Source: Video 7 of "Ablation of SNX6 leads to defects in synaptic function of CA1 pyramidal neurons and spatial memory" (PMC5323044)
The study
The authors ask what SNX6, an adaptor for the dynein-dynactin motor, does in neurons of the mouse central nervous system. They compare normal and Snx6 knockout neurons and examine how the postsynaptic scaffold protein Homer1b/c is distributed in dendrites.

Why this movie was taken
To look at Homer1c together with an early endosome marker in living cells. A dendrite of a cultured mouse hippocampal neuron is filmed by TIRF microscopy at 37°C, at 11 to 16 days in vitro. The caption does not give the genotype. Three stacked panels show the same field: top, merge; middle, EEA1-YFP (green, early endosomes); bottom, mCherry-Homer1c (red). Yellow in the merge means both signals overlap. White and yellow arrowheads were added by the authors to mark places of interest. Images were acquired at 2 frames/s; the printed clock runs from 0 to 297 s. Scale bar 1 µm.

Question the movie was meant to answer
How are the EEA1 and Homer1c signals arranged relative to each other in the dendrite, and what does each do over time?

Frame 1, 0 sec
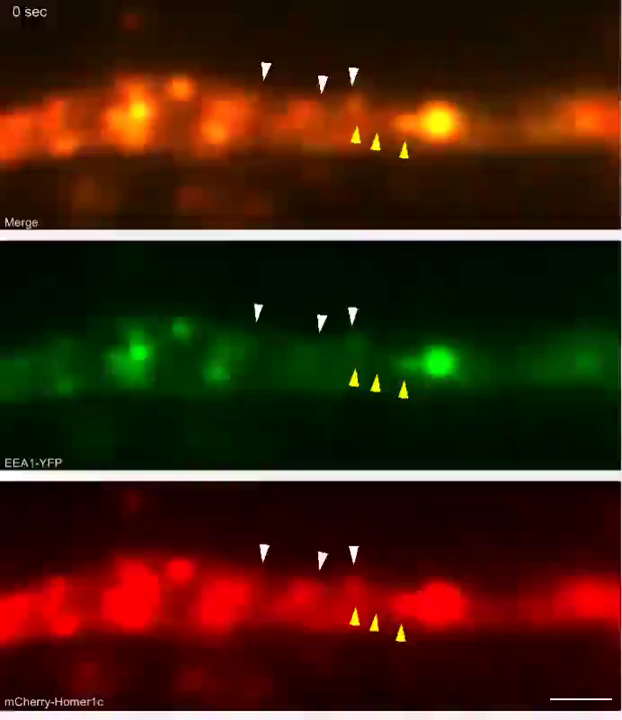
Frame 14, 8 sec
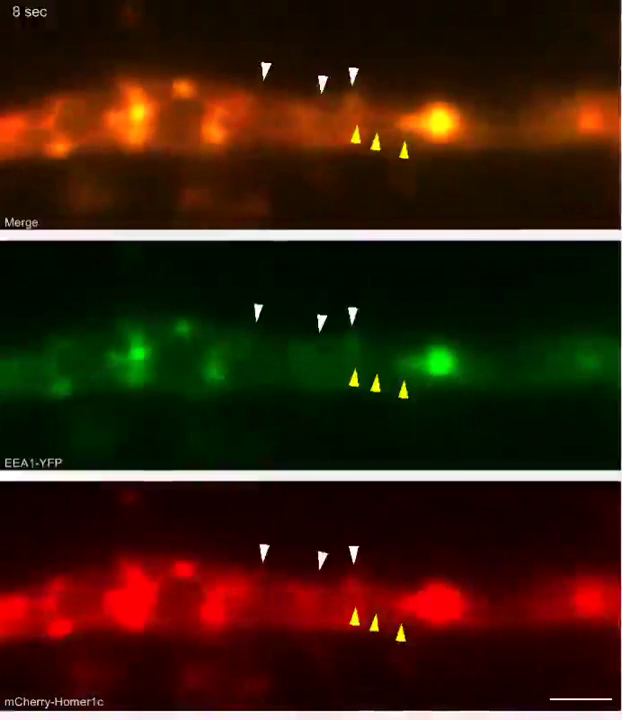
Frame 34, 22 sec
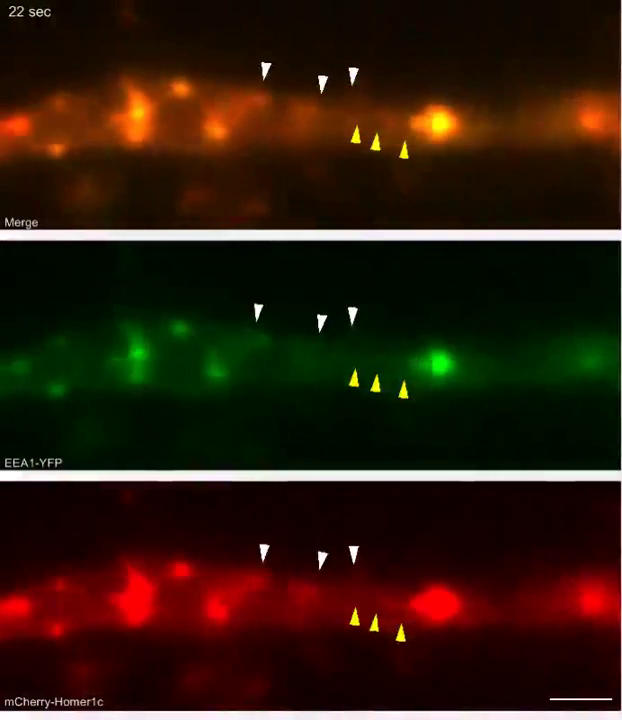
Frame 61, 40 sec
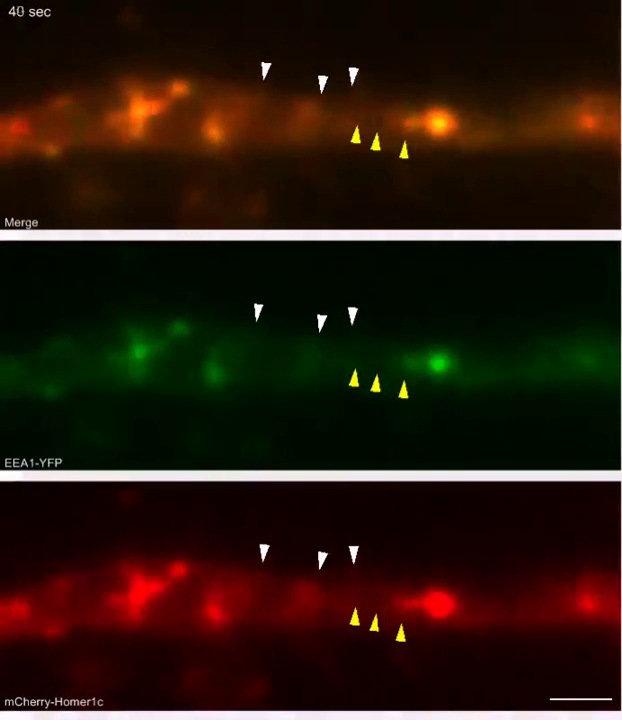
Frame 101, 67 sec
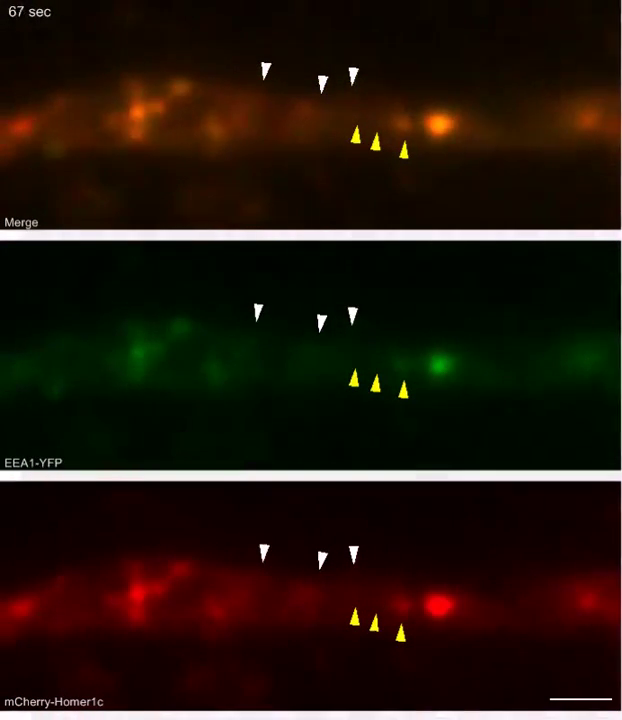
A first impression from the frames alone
A stationary early endosome extends a process and yields a separate compartment carrying both EEA1 and Homer1c. Seen: an early extension shortens by about 22 s. A process regrows from about 30 s, persists for about half a minute, and ends as a separate peak about 0.6 µm from the parent by 60-67 s, while the parent stays put. Established: sorting nexins with BAR domains, including SNX6, act in endosomal tubulation, and EEA1 marks vacuolar early endosomal domains more than recycling tubules. A daughter that keeps EEA1 is therefore less typical of a recycling carrier. Inference: Homer1c may be partitioned with early endosomal membrane during division of an endosome, so that endosome division multiplies scaffold carriers. Retraction followed by regrowth suggests repeated motor pulls at one site.

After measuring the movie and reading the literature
Endosome appears to shed a double-labelled piece
In one event in one mouse neuron dendrite, a small spot carrying both an early endosome label and the scaffold label Homer1c separates from a large stationary spot with both labels, an event the authors themselves marked with arrowheads and described as suggesting fission.

This is one event in one dendrite, and the source paper already describes it. The tests that would prove fission did not succeed: the parent does not measurably lose what the daughter gains beyond a brief interval, and the apparent neck is no more than two blurred spots would give. Membrane or lumen markers, single-label controls and an EEA1 movie from a Snx6 knockout are not available.

What is seen. A large, bright, nearly stationary spot carries EEA1-YFP and mCherry-Homer1c. A shoulder on its left shrinks by frame 43 more than bleaching explains: green beside the parent falls to about a quarter while a control cluster keeps over half. It then regrows while everything else fades, by 28% in green and 15% in red after control correction from frame 43 to 49. A second peak stands about 0.6 µm from the parent near 67 s, and the channels agree on the separation.

The finding needs a correction. At 60-67 s the spots are not yet clear of each other; the gap reaches shaft level at about 94-97 s, after which the small spot steps away, settles about 0.9 µm from the parent and later drifts on along the yellow arrowheads.

What it may mean. Fission is the favoured reading at about 50%, because the process extends outward in both channels and no incoming track is seen. Two endosomes touching from the start is nearly as likely, about 42%: a shoulder is there in frame 1, a two-blob fit works throughout, and the bridge needs no extra membrane. Between frames 43 and 50 the green parent falls 8% as the process gains 22%, but the total then wanders, and red is clipped. Daughter and parent share both labels in nearly equal proportion, about one fifth. This fits even partition, but red and green are similar almost everywhere, so YFP bleed-through is not excluded. Motor pulls, SNX6 and multiplication of scaffold carriers are untested.

Repetition. No repeat is established in four movies opened. Video 6 has a suggestive nub and a later separate spot, not tracked. The others lack EEA1.

Source and literature. The Video 7 caption states that a double-positive vesicle detaches from a large structure, 'suggesting fission'. Figures 4, 6 and 6-figure supplement 2 do not plot it. Fission of SNX6 vesicles and motor pull on SNX1 tubules were reported in PMC2714578. What is left is timing and ratio detail for one event: low interest.

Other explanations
1. Two endosomes docked and unresolved from the start, one leaving. For: shoulder from frame 1; the fit always places a second blob 0.36-0.55 µm away before separation; two blobs plus blur account for the bridge within fit error. Against: only that the process stretches gradually and retracts and regrows, which a jiggling docked endosome could also do. Probability about 0.42.
2. Arrival from elsewhere or from depth. Against: kymographs show outward movement from the parent and no incoming track; arrival in depth behind the blur is not excluded. Probability about 0.05.
3. Bleaching or display clipping only. It explains the shrinking halo, not regrowth or departure in both channels. Probability about 0.03.
Separate issue, YFP bleed-through into red: red/green correlation 0.93 at frames 150-220, quartiles 2.2-3.0, and similar shaft decay in both channels, are for it; left-edge puncta at about 6 against 2.5 for the daughter are against it, as is the paper's count of about a third of Homer1c puncta without EEA1. Not excluded.

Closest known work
PMC5323044 (opened; passages and three figures): same movie, same event, same reading of fission. Left over: retraction and regrowth, separation time, and label ratio, for one event.
PMC2714578 (opened, passages): live SNX6 vesicles undergo fission and fusion, and dynactin is proposed to give longitudinal pull assisting fission of SNX1 tubules. Same idea; differs in being non-neuronal and without Homer1c.
PMC9845747 (opened, passages; review): motors and endosome fission in general.
PMC10397212 (opened, one passage): lists fission as part of early endosome maturation.
PMC3091875 and PMC7194439 (not opened; title and abstract opening only): tubular endosome fission; EEA1 vesicle cycle.

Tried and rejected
Mass balance: suggestive only at frames 43-50, unstable later, red clipped. Parent against control fading: no difference after frame 50. Neck excess over two-blob blur: not above fit error, so the earlier reading of a visible bridge as evidence for a neck is withdrawn. Ratio map for bleed-through: inconclusive. Early red fits rejected because of clipping. One script failed on array size and was rerun.

